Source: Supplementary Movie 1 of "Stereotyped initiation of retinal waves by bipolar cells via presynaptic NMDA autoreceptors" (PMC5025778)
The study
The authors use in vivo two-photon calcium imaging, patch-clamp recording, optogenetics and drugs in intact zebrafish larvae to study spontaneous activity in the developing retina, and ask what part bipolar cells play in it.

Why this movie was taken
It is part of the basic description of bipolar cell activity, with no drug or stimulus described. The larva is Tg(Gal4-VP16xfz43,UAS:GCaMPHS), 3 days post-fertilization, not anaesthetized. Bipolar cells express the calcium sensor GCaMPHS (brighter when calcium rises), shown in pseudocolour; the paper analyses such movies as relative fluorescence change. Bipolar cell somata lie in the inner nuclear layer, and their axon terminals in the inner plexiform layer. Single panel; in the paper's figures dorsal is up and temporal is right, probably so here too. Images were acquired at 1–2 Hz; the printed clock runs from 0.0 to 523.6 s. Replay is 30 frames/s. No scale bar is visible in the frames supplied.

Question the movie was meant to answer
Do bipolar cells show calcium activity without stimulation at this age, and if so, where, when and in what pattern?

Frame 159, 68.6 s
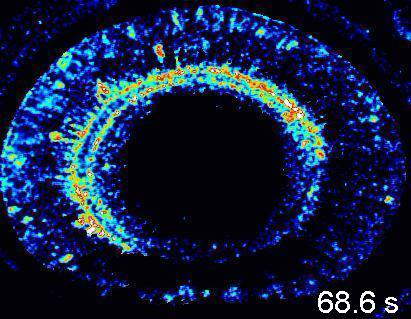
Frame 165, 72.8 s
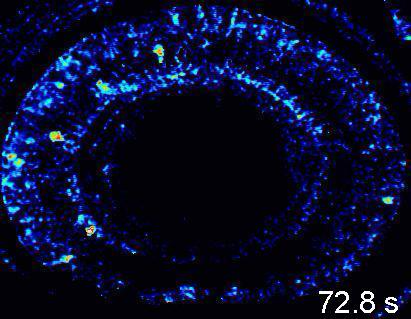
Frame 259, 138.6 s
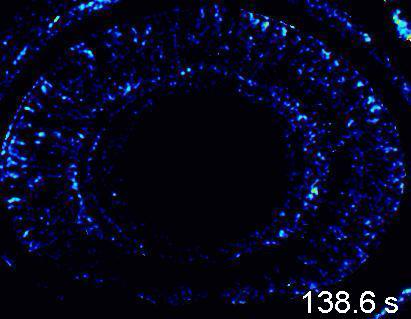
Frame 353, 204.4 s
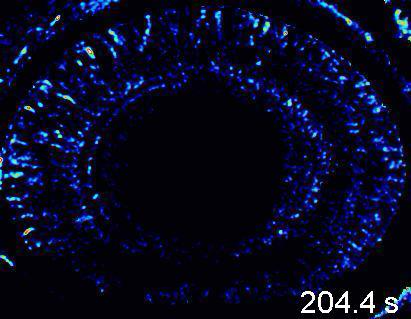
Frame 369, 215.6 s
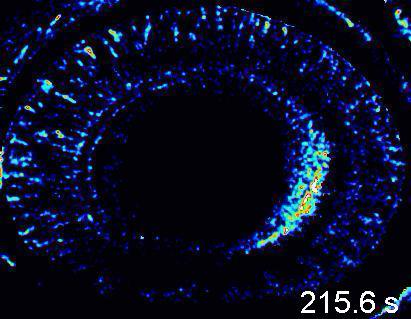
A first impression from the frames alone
Shutdown follows a similar regional map in every wave, although the recruitment pattern changes. Frames: at 68.6, 233.8 and 457.8 s the remaining active terminals form almost the same arc. It is lost from the ventral-temporal retina and ventral rim, and it ends temporally near the same dorsal-temporal position. The final remnants are dorsal-temporal to dorsal-nasal and mainly in the outer band (72.8, 236.6 and 463.4 s). Recruitment was not equally fixed: the dorsal-nasal terminals joined last in the slow first wave but within about 3 s in the later two, yet they are among the last to recover each time. Inference: the stop may depend on fixed regional properties, such as amacrine inhibition, potassium currents or coupling domains, and not only on a timer started locally at onset. The dorsal-temporal edge could be a functional boundary.

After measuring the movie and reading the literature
Retinal waves switch off in a fixed order
In three young zebrafish, all eight retina-wide waves of bipolar cell activity that could be measured switched off on the temporal side before the nasal side, including one wave started on the nasal side, where the nasal side had lit up slightly first.

Before vision begins, bipolar cell terminals in the zebrafish retina fire in slow waves. The source paper shows that these usually start on the temporal side. The first reader noticed that they also stop in a set order, and proposed that fixed regional properties set it.

Two tests are missing. No wave in the movies recruits the nasal retina clearly before the temporal retina, and none was recorded here with inhibition blocked. The cause is therefore untested.

The order itself is real. Temporal terminals shut off before nasal ones in 8 of 8 global waves from three larvae. In Movie 1 the three waves leave almost the same arc, and their half-fall maps correlate at 0.95-0.99. But all three start in the same place, and a timer from onset does as well as position in the second wave. Brightness also correlates moderately with off-time there (r = 0.33-0.64).

Movie 3 separates these better. In another larva, large waves were triggered at temporal (two), dorsal (one) and nasal (one) terminals. Shutdown maps correlate at 0.98-1.00, recruitment maps as weakly as 0.12. After the nasal trigger the two sides lit almost together: nasal led by 0.37 s at 20% rise and 0.10 s at half-rise, less than one frame. Yet nasal terminals switched off 3.5 s later, after about 12.1 s of activity against 8.5 s. One shared timer misses by 1.2-1.4 s; the other waves' map misses by 0.14-0.63 s, and a timer whose length varies by region by 0.22-0.44 s. Brightness-matched bins keep an average nasal delay of 2.4-3.8 s, and final decay is no slower nasally.

Several results narrow the claim. At a given position, shutdown still moves 0.61 s per second of onset shift. The dorsal-temporal edge moves, so no boundary is shown. Outer-layer remnants are inconsistent. Movie 2's wave follows the order, by 54 s at half-height but only 9 s near extinction, with patchy decay. The paper's averaged NMDA-uncaging traces show no shorter temporal response.

Graded regional durations and a shutdown front spreading from the temporal side fit equally well. Inhibition, depletion and potassium conductance are untested.

The paper plots traces where the later nasal end can be seen (Fig. 1b,c; Fig. 2a) and durations pooled across regions (Supplementary Fig. 4), but I found no analysis of shutdown order. The nearest other paper I opened, on mouse waves, concerns a temporal-to-nasal propagation bias. The next test is fall maps for strongly nasal-first waves, with and without picrotoxin, in more larvae.

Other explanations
1. One universal local timer from onset. Against: near-equal onsets in the nasal- and dorsal-trigger waves (lag -0.1 and 0.5 s) but shutdown lags of 3.5 and 4.1 s. For: rise-fall r = 0.79-0.89 in Movie 1 and up to 0.96 in Movie 3; ties with the map in Movie 1 wave 2. About 5%.
2. Region-specific timers (onset plus regional duration). As good as the fixed map in Movie 3: better in waves 2 and 4, worse in 1 and 3; in Movie 1 better in wave 2, worse in 1 and 3. Not excluded; a form of the favoured account.
3. A shutdown front spreading from the temporal side. The smooth gradient fits; not separable from graded durations. About 30% as mechanism.
4. Brightness. Fall versus peak r = -0.05 to 0.14 in Movie 3; brightness-matched nasal delay 2.4-3.8 s on average, though the smallest single match was -0.44 s. Against me: in Movie 1 r = 0.64, 0.33, 0.35. About 7%.
5. Regional indicator level or buffering. 75-25% fall is about equal or longer temporally (2.2-2.9 s) than nasally (1.9-2.2 s), so the plateau ends later. Baseline expression not measurable. About 10%.
6. Drift or focus. Slow drift is visible; unlikely to repeat this order in three larvae. About 2%.

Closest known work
Nearest: PMC5025778 (source, opened): same waves; stereotyped temporal INITIATION, larger temporal NMDA responses, longer OFF than ON durations; traces show a later nasal end. Left as new: the shutdown map, its stability across trigger sites, and shorter temporal than nasal activity.
PMC10181181 (passages opened): mouse stage III waves tend to travel temporal to nasal, OFF ganglion cells delayed. Same axis, but propagation, not shutdown.
PMC4861735 (review, passages opened by keyword): the returned passages state no regional shutdown order.
PMC9938278 (abstract opening only): model of cholinergic wave generation, propagation and direction bias.
PMC9988258, PMC3812233 (abstract openings only): wave mechanisms; no regional shutdown map seen.
Six searches, open PubMed Central only; absence is weak evidence.

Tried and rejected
- "Recruitment reversed" in the nasal-trigger wave: withdrawn; the lead is below one frame.
- 10% onset times: could not be measured in all regions because baseline noise or early start hid the crossing.
- Fixed dorsal-temporal boundary: not supported, the edge moves.
- Brightness and slow decay: tested, do not explain Movie 3; brightness correlates moderately with off-time in Movie 1.
- Fixed map alone: incomplete, 0.61 s per s of onset remains.
- Outer-band remnants: inconsistent, at the sampling limit.
- Movie 2 as a map replicate: one long wave with uneven, patchy decay, so only regional order was counted.
- Ventral bins with signal below 0.1 left out of statistics; ventral trigger gave no large wave.

